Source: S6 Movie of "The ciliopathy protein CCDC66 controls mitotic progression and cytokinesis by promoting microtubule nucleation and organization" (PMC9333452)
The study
The authors ask what CCDC66, a microtubule-associated protein linked to ciliopathies, does in dividing human cells. They deplete it with siRNA in U2OS osteosarcoma cells and follow the cells by live imaging and in fixed preparations.

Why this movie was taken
It is one of a set of time-lapse examples used to follow the fate of individual cells after control or CCDC66 siRNA. This one shows CCDC66 siRNA-treated cells. They stably express mCherry-H2B (red), which labels chromosomes/DNA. The grey background looks like a transmitted-light image, but the paper does not say so. Single panel, Leica SP8 confocal, 20x objective, 37°C; imaging began about 48 h after transfection. One image every 6 min; the full recording is given as 16 h in the caption and 12 h in the figure legend. This file has 37 frames, so it is probably an excerpt (about 3.6 h if no frames were skipped). No clock is visible in the frames supplied. The caption gives a 5 µm scale bar.

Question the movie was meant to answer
What do the labelled chromosomes and the cells do over time after CCDC66 siRNA, and what is the outcome for any cell that enters mitosis?

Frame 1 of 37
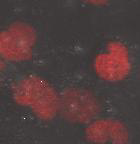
These are U2OS osteosarcoma cells about two days into CCDC66 depletion, and every nucleus in view appears to be in interphase. mCherry-H2B is built into nucleosomes, so it reports where the DNA is and how tightly it is packed. Here it fills broad, fairly smooth areas, with no separate condensed chromosomes, metaphase plate or paired anaphase masses.

One nucleus, deeply notched on one side, is clearly brighter than its neighbours. It may hold more DNA or reporter, be more compact, or be starting to condense before mitosis; one frame cannot separate these. Several others look lobed or indented, including a two-lobed one that could be two touching nuclei. Such shapes can follow faulty division, but U2OS nuclei are often irregular, so they are not evidence of a CCDC66 effect. The cytoplasm gives little contrast, so cell borders and rounding are hard to judge.

Normally, a cell entering mitosis condenses its chromosomes, loses its nuclear envelope and builds a microtubule spindle. The spindle aligns the chromosomes, the checkpoint delays anaphase until kinetochores are attached, and cytokinesis separates the daughters. Because CCDC66 binds microtubules, the experiment asks whether cells lacking it align and segregate chromosomes, stall, or die. Spindles are unlabelled, so their behaviour must be inferred from the DNA.

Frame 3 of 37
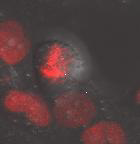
One cell has entered mitosis, most likely the one with the bright, notched nucleus. That nucleus was still smooth-edged one image earlier. Its place is now empty, and a rounded cell lies closer to the neighbours on the notched side. The jump is large for 6 min, so either this is a different cell, or it pulled in its adhesions and shifted as it rounded, or images were skipped. If it is the same cell, its brightness probably did reflect late G2 or prophase.

Its mCherry-H2B is now much brighter and gathered into an angular, roughly V-shaped mass with fainter chromatin in the angle, so the chromosomes have condensed. The nuclear envelope has probably broken down, letting spindle microtubules reach the kinetochores. The uneven mass fits prometaphase, before chromosomes reach the spindle equator. Disorder this early is normal and does not yet show a CCDC66 effect; what matters is whether a tight plate forms. The neighbours remain in interphase.

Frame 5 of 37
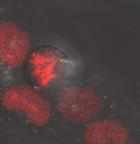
The mitotic cell has not held a tight metaphase plate, and it has not entered anaphase. Six minutes ago its mCherry-H2B chromatin lay in a compact, slightly kinked bar across the cell, as if kinetochore microtubules had brought most chromosomes to the spindle equator. The chromosomes now form a broader, roughly triangular mass, with a dense arm on one side and fainter chromatin around it. No two separating sets are visible, so the checkpoint is probably still holding anaphase back.

The simplest explanation is a rotating or tilting spindle: a plate looks thin edge-on and broad when oblique, and the rounded cell has also shifted toward its interphase neighbours. The V-shaped mass seen earlier could likewise have been a tilted plate. Alternatively, weak attachments let chromosomes slip out of alignment, or extra poles bent the plate. CCDC66 loss could plausibly cause either, but with the spindle unlabelled these frames cannot decide.

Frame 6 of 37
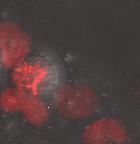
The chromosomes have spread further instead of closing into a plate, so the cell still looks unaligned about 20 to 25 minutes after we first could have seen it enter mitosis. The mCherry-H2B chromatin now has a bright, bent arm on the side away from the neighbours and a second dense stretch reaching toward them. Weaker signal and a small bright clump lie between the two. They are not parallel, cleanly separated sets, so this does not read as normal anaphase, although an early, uneven or multipolar one cannot be excluded.

A flat plate that was merely tilting should look like an even oval, so separate arms somewhat weaken that explanation. A ring of chromosomes seen obliquely, or a plate bent around extra spindle poles, fits better. Compression blocks cut through the chromatin, so the small gaps and the clump are unreliable. The rounded cell has moved up against its interphase neighbours, probably because its adhesion is weak. This duration alone is still normal.

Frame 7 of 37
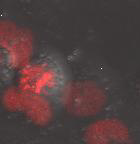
The cell is still in mitosis without anaphase, and its chromosomes now look split between a partial plate and an unaligned group. The dense mCherry-H2B bar on the side away from the neighbours has persisted and become straighter and thicker, as expected if spindle microtubules are holding those chromosomes together. The second dense stretch has broken into weaker, scattered patches facing the neighbours. In anaphase the two sets would normally stay compact and move apart within 6 minutes, so the early-anaphase reading is now less likely.

The patches may be chromosomes that have not congressed or have slipped from the plate, and unattached kinetochores among them would keep the checkpoint active. A tilted ring or bent plate, partly out of focus, could look similar, and compression makes the small patches unreliable. About 24 to 30 minutes of mitosis is still normal. The neighbouring interphase nuclei shifted in the same direction, so this latest displacement says little about the mitotic cell's adhesion.

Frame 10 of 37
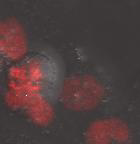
The cell is still held in mitosis, about 42 to 48 minutes in if no images were skipped, and its chromosomes are being rearranged rather than separated. The straight mCherry-H2B bar has not lasted: it gave way to a broad block, then to angled arms, and now to several clumps around dimmer gaps. The chromatin keeps changing shape without two sets moving steadily apart, and the cell stays rounded with no visible furrow. This argues further against anaphase and weakens my reading of the bar as a stable partial plate.

Probably unattached kinetochores are keeping the checkpoint on while microtubules capture, lose and move chromosomes. Extra spindle poles could produce a similar branched pattern, as could a rotating spindle seen end-on. Overlap with the lobed interphase nucleus and compression blocks make clumps uncountable. In the matching control-siRNA movie, one cell went from rounding to anaphase in four images, nominally 24 minutes, so a delay is becoming likely, though one control cell cannot establish it.

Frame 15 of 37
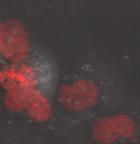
The cell is still in mitosis, now about 72 to 78 minutes in if no images were skipped, and it seems to be trying again to align its chromosomes without finishing. The mCherry-H2B clumps merged into a broad mass and then an open, curved one. A dense bar followed, and in the last two images it lies obliquely with weaker, patchy chromatin on both sides. The cell stays rounded, with no furrow or two sets moving apart.

A bar flanked by scattered chromatin suggests a partial plate with chromosomes left toward the poles, probably enough unattached kinetochores to keep the checkpoint on. The bar's changing angle suggests that the spindle is rotating or that its attachments are unstable. Extra poles or out-of-focus chromatin could look similar, and the field edge now cuts off part of the mass. A delay is now more likely than before, but without a control here it cannot be pinned on CCDC66 loss. The neighbours remain in interphase.

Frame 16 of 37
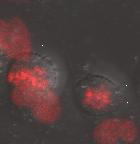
A second cell has now entered mitosis, giving another test of chromosome alignment without CCDC66. One image ago the nucleus beside the first mitotic cell was broad, smooth and lobed. Its mCherry-H2B has now contracted into a smaller, brighter, clumpy mass, and a curved edge around it suggests the cell has rounded up. This fits condensed chromosomes in prometaphase, probably with the nuclear envelope already broken down. Early cell death could also shrink and clump chromatin, so the next images matter. As with the first cell, no intermediate prophase was seen, which suggests images may have been skipped and my elapsed times may be too short.

The first cell remains in mitosis, at least 78 to 84 minutes in. Its whole chromosome mass is back in view as a bent bar with a separate clump to one side, so out-of-view chromatin no longer explains the disorder. Unaligned chromosomes or a multipolar spindle remain plausible. Neither cell shows anaphase.

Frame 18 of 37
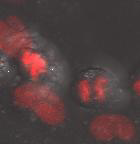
The second cell has satisfied its checkpoint and entered anaphase, while the first cell is still in mitosis. The second cell's clumpy chromosomes first closed into a tight, straight metaphase plate. One image later they are two parallel sets with a clear gap and no visible bridge, so cohesin has been cleaved and a bipolar spindle is pulling the sisters apart. That rules out the early death I raised. One set is less compact, but a lagging chromosome cannot be resolved, and the two sets carry about equal mCherry-H2B signal. Under 20 minutes from interphase to anaphase is unusually fast, which again suggests skipped images.

The first cell, at least 90 to 96 minutes in, went from spread arms to one thick, bright, wedge-shaped mass. Its chromosomes may be congressing again, or a disordered plate may have turned; no anaphase is visible. Under the same siRNA treatment, one cell aligns and divides while its neighbour stalls. Depletion may vary between cells, but the two also began differently: before mitosis the first cell held about 2.3 times the second cell's H2B signal, and its early bar was roughly 35 to 40% longer than this plate. It may have more chromosomes, and so perhaps extra centrosomes, or simply more reporter.

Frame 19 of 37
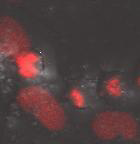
The second cell has carried its sister chromosomes well apart, so its spindle worked through anaphase. The distance between the centres of the two mCherry-H2B sets has grown about 2.5-fold in one image, with no clear bridge between them. Microtubules probably shortened toward the poles while the spindle elongated, and the cell is now in late anaphase or telophase. One set is a compact bar and the other a ring with a dim centre. Sister sets often form rings around the spindle axis, so the two probably lie at different angles, as when daughters turn during cytokinesis. The furrow is not clearly resolved, and faint signal beside the ring is too weak to call a lagging chromosome.

The first cell, now at least 96 to 102 minutes in, still holds one bright mass, changed from a wedge to a thick, notched C. Its chromosomes may be curved around a spindle pole, or form a bent plate or tilted ring. Its neighbour's success makes a general problem with imaging or culture conditions a less likely cause of the delay.

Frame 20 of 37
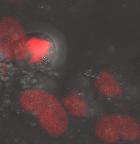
The second cell has left mitosis, and its daughters have rebuilt interphase nuclei. The two compact mCherry-H2B sets have become broader, much dimmer, fairly smooth nuclei, so the chromatin has decondensed, probably within new nuclear envelopes as Cdk1 substrates were dephosphorylated. The daughters are similar in size and smaller than neighbouring nuclei, as expected in early G1. No bridge or micronucleus is visible, though a small one could be missed, and completed abscission cannot be seen. Such full decondensation usually takes much longer than 6 minutes, which is stronger evidence that images were skipped.

The first cell has therefore probably been in mitosis well beyond the 102 to 108 minute minimum. It remains clearly rounded, with a curved cell edge around one bright, condensed mass, now a blunt wedge instead of a notched C. Its chromosomes or spindle have probably rearranged again without anaphase. Death can also compact chromatin, but there is no visible blebbing or fragmentation.

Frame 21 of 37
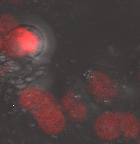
The first cell is still held in mitosis, at least 108 to 114 minutes in, with its chromosomes condensed in one mass. The cell edge is smooth and nearly circular, with no furrow or blebs, so neither cytokinesis nor overt death has begun. Its mCherry-H2B mass has changed from a blunt wedge to a rounder block, off-centre toward the cell's free side. This could be a plate turned toward face-on, or chromosomes drawn together around a poorly organised spindle. Long arrest can also let chromatin clump before death, but nothing yet favours that. The fainter haze on the other side is probably the overlapping interphase nucleus, though out-of-focus chromosomes could add to it.

The second cell's daughters continue into G1: both nuclei are slightly broader and about 15 to 20% dimmer than one image ago, as expected when chromatin loosens, nuclear import swells the nucleus and the cells flatten. The two stay closely matched in brightness. One looks indented, but no separate micronucleus is visible.

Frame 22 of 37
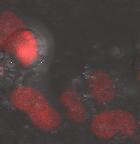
The first cell is still in mitosis, at least 114 to 120 minutes in, and its chromosomes have been reorganised again without separating. The rounder mCherry-H2B block has become a thick oval, dense at one end and weaker at the other. This is what a broad or bent plate would look like if the spindle had turned. It is much thicker than the second cell's plate just before anaphase, so either it is tilted or many chromosomes lie off the equator. The checkpoint is probably still active, since no second set or furrow is visible.

The smoother outline could also mark the start of mitotic exit without division, but the chromatin remains far brighter than any interphase nucleus, so decondensation is not evident. There is still no blebbing or fragmentation. The faint haze beside the mass runs into the neighbouring interphase nucleus, which favours overlap over stray chromosomes.

The second cell's daughters and the other neighbours remain in interphase.

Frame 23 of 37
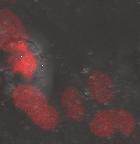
The first cell, now at least 120 to 126 minutes into mitosis, has lost its single compact chromosome mass. Its mCherry-H2B chromatin forms a broad, angular block plus a smaller bright clump, not fully separated from it, toward the interphase neighbour. The clump may be chromosomes off the plate or near a pole, where unattached kinetochores would keep the checkpoint active. It could also be the exposed part of a second set lying largely behind or in front of the block, so its small size does not exclude an anaphase seen nearly end-on, or an uneven one.

The block also looks dimmer than one image ago, while most neighbours change little. Part of this is weaker transmitted light over the cell, which may mean that it is starting to flatten. The chromatin may also have spread, left focus or begun to decondense; one image cannot decide. The faint haze has shifted with the mass, below the neighbour's nucleus, so I should revise my overlap reading: some is probably this cell's out-of-focus chromatin. No furrow or blebbing is clear, and the other cells remain in interphase.

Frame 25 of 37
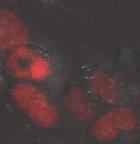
The first cell, at least 132 to 138 minutes after entering mitosis, now has its chromatin in two joined masses of nearly equal content, so it is probably leaving mitosis. One is a dense mCherry-H2B clump on the free side; the other is a weaker, smoother ring around a dark centre. Each holds about half the signal. Together they hold roughly 90% of what this cell's nucleus had before mitosis, and the second cell's two daughters also keep nearly 90% of theirs. Both masses therefore probably belong to this cell. The small clump seen earlier became the upper part of the ring and then dimmed, which also ties the ring to this cell.

Near-equal halves fit a chromosome separation along an axis we see poorly, or between images, better than slippage, which commonly leaves one nucleus. A slipped mass could still fall into two equal lobes by chance. The ring's near-interphase brightness suggests decondensation, while the clump is still condensed or stands on edge. Chromosomes bent around a spindle pole could leave the hole. A smooth, curved edge seems to enclose both parts, without a furrow or clear blebs, so cytokinesis is not evident. The other cells, including the second cell's daughters, remain in interphase.

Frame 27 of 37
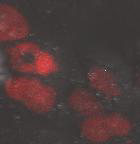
The first cell has settled into a stable chromatin arrangement, which fits exit from mitosis better than continued attempts at alignment. It is at least 144 to 150 minutes past mitotic entry. Until recently its chromosomes changed shape in almost every image, as expected with a working spindle, but the dense mCherry-H2B clump and the weaker ring have kept their relationship across three images and moved together. Each still holds about half the signal. The dark centre is slightly larger and less round, so the ring is being reshaped slowly.

The curved edge of the rounded cell is no longer clear. The cell may be flattening as Cdk1 activity falls, although a focus change could also hide it. The even split favours two nuclei from a poorly seen anaphase, in one cell or in two closely touching daughters, over slippage into one lobed nucleus; a division plane cannot be seen. The clump is still too dense for full decondensation, so dying chromatin remains possible, but no blebs or fragments are visible. The neighbours remain in interphase, with nuclei shifting and changing outline as the cells move.

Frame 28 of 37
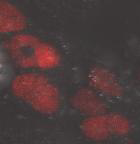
The first cell is continuing out of mitosis, at least 150 to 156 minutes after it entered. The peak of its dense mCherry-H2B clump is slightly less intense than one image ago, while the weaker ring has kept its near-interphase brightness. This fits chromatin loosening as Cdk1 activity falls, with the clump lagging behind the ring. Dying chromatin would more often shrink, brighten or break up, so death is a little less likely, although the change in one image is small and focus could contribute.

The dark centre persists while the whole cell shifts, so it is probably a real hole in the chromatin, perhaps left where chromosomes surrounded a spindle pole. Sister nuclei usually decondense together, as the second cell's daughters did, so this asynchrony is unusual; the clump may also look brighter because it is thicker or stands on edge. No furrow or gap separates clump from ring, so two nuclei in one cell, two touching daughters and one deeply lobed nucleus all remain possible. The other cells remain in interphase.

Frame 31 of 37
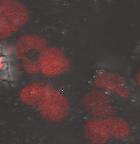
The first cell now looks to be almost back in interphase, at least 168 to 174 minutes after entering mitosis. Its dense mCherry-H2B clump has dimmed progressively and become a broad, smooth oval, only modestly brighter than the neighbouring nuclei. Over the last six images its peak has fallen by almost a third and its area has grown by about 40%, while its total signal has stayed the same. The chromatin is therefore spreading, not losing reporter or merely leaving focus: it is decondensing, probably in a new envelope as Cdk1 activity falls. Dying chromatin would not be expected to relax this way, so death during this exit is now unlikely.

The ring and its hole persist, so this is probably a toroidal nucleus, a shape linked to chromosome missegregation in other cells (PMC10822581). A clearer boundary now separates ring and oval, and each still holds about half the signal, so two nuclei are more likely than one slipped nucleus. Whether they share one cell cannot be seen.

A granular, high-contrast cell with very bright chromatin is entering beside the ring as the cells drift. It is probably rounded, either mitotic or dying; too little is visible to tell.

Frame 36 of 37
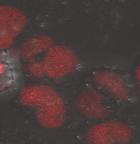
The first cell has finished returning to interphase, at least 198 to 204 minutes after entering mitosis. Its oval nucleus has swelled and dimmed close to its neighbours' mCherry-H2B level while keeping nearly the same total signal, as expected when chromatin decondenses and nuclear import resumes. The change was gradual, with no fragmentation, so the chromatin's owner has survived mitotic exit so far. The adjoining ring nucleus persists, and its hole has varied from image to image without a steady trend, so it is a lasting feature of the nucleus.

Oval and ring are similar in size and still hold about half the signal each. Anaphase with failed cytokinesis, leaving one binucleate cell, or a division into two touching daughters therefore fits better than slippage into a single nucleus. Cell borders are not visible, so these two cannot be told apart. Bending of a segregated set around a spindle pole could have left the ring in either case.

The granular cell at the edge still has a very bright chromatin clump; death seems likelier than mitosis, but it is mostly out of view. The other cells remain in interphase.

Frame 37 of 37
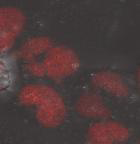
The first cell's two adjoining nuclei stay in interphase, with no sign of renewed condensation or fragmentation, at least 204 to 210 minutes after it entered mitosis. Oval and ring still touch, differ little in mCherry-H2B brightness, and each holds about half the signal. The ring's hole is now slanted but no different in area, so the ring is stable.

The granular cell remains granular, but its bright chromatin clump is no longer visible. The clump may have left the field or focus, or dispersed, so I can't assign the cell to death or mitosis.

Of the two cells followed after CCDC66 siRNA, one aligned and segregated its chromosomes. The other went through a long, disordered mitosis and ended alive as two abutting nuclei of near-equal H2B content, one of them ring-shaped. Poor kinetochore attachment or spindle organisation probably caused that delay. That cell also began with over twice the H2B signal, so extra chromosomes could have contributed. The unlabelled spindle, likely skipped images and unseen cell borders leave CCDC66's role, and whether cytokinesis occurred, unresolved.

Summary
Mitosis depends on microtubules attaching chromosomes to a spindle; the checkpoint normally delays anaphase until they do. mCherry-H2B reports only the DNA side of this. Times assume 6 min per image, but skipped images are likely: chromatin decondensed in about half as many images here as in the control-siRNA movie, so true durations may be longer.

All nuclei began in interphase. One cell had entered mitosis by frame 3 (12 min). It stayed rounded while its condensed chromosomes repeatedly gathered and spread, without a lasting plate or recognisable anaphase. By frames 24 to 25 (138 to 144 min) its chromatin was in two joined masses, a dense clump and a dim ring, each with about half the H2B signal. The clump then gradually decondensed into an oval nucleus (frames 28 to 36, 162 to 210 min) at constant total signal, and remained beside the ring at the end.

A neighbour entered mitosis at frame 16 (90 min), formed a plate, segregated two equal chromosome sets at frame 18 (102 min) and had two daughter nuclei by frame 20 (114 min). Followed neighbours stayed in interphase. A granular cell at the edge had an uncertain fate.

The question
Partly answered. After CCDC66 siRNA, the first cell spent at least about two hours in disordered mitosis (frames 3 to 23), then returned to interphase alive as two abutting nuclei (frames 24 to 37). A control-siRNA cell in the same set took four images from rounding to anaphase, so about twenty images is a clear delay. The near-equal split favours a poorly seen anaphase, with failed cytokinesis or with two daughters left touching, over slippage into one nucleus, but no furrow or cell border was seen. The second cell aligned and segregated its chromosomes without a visible error (frames 16 to 20), so the defect was not universal. Two cells, with no depletion measurement or spindle label, cannot show that CCDC66 loss caused the delay. Poor spindle organisation or attachment is a plausible guess: CCDC66 is known to sit at spindle poles and on spindle microtubules (PMC6776500).

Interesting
1. The ring-shaped nucleus (frames 24 to 37). Ring and oval together hold about 90% of the signal the first cell had before mitosis, and the second cell's daughters kept a similar fraction, so the ring probably came from this cell, not from an uncovered neighbour. Chromosome sets can bend around persistent spindle poles (shown after Aurora A inhibition, PMC12669695), and toroidal nuclei are linked to missegregation (PMC10822581). Persistence: sure; parentage: fairly sure; pole wrapping: a guess. Test with z-stacks and membrane, tubulin, NuMA and lamin labels.

2. Different outcomes in adjacent cells. Before mitosis the first cell had about 2.3 times the second cell's H2B signal, and its early plate-like bar was roughly 35 to 40% longer. It may have had more chromosomes and centrosomes, perhaps from an earlier failed division, or only more reporter. Depletion may also differ. The contrast is clear, its cause unknown. Test by tagging endogenous CCDC66, labelling centrosomes and measuring DNA content, with siRNA-resistant rescue.

3. Return to interphase after a long mitosis, without visible fragmentation. In RPE1 cells, mitosis beyond about 60 to 90 min can trigger p53-dependent G1 arrest (PMC11821534), so survival need not mean proliferation. Survival to the end is fairly sure; later arrest is a guess. Test with longer tracking, a FUCCI reporter and p21 staining.

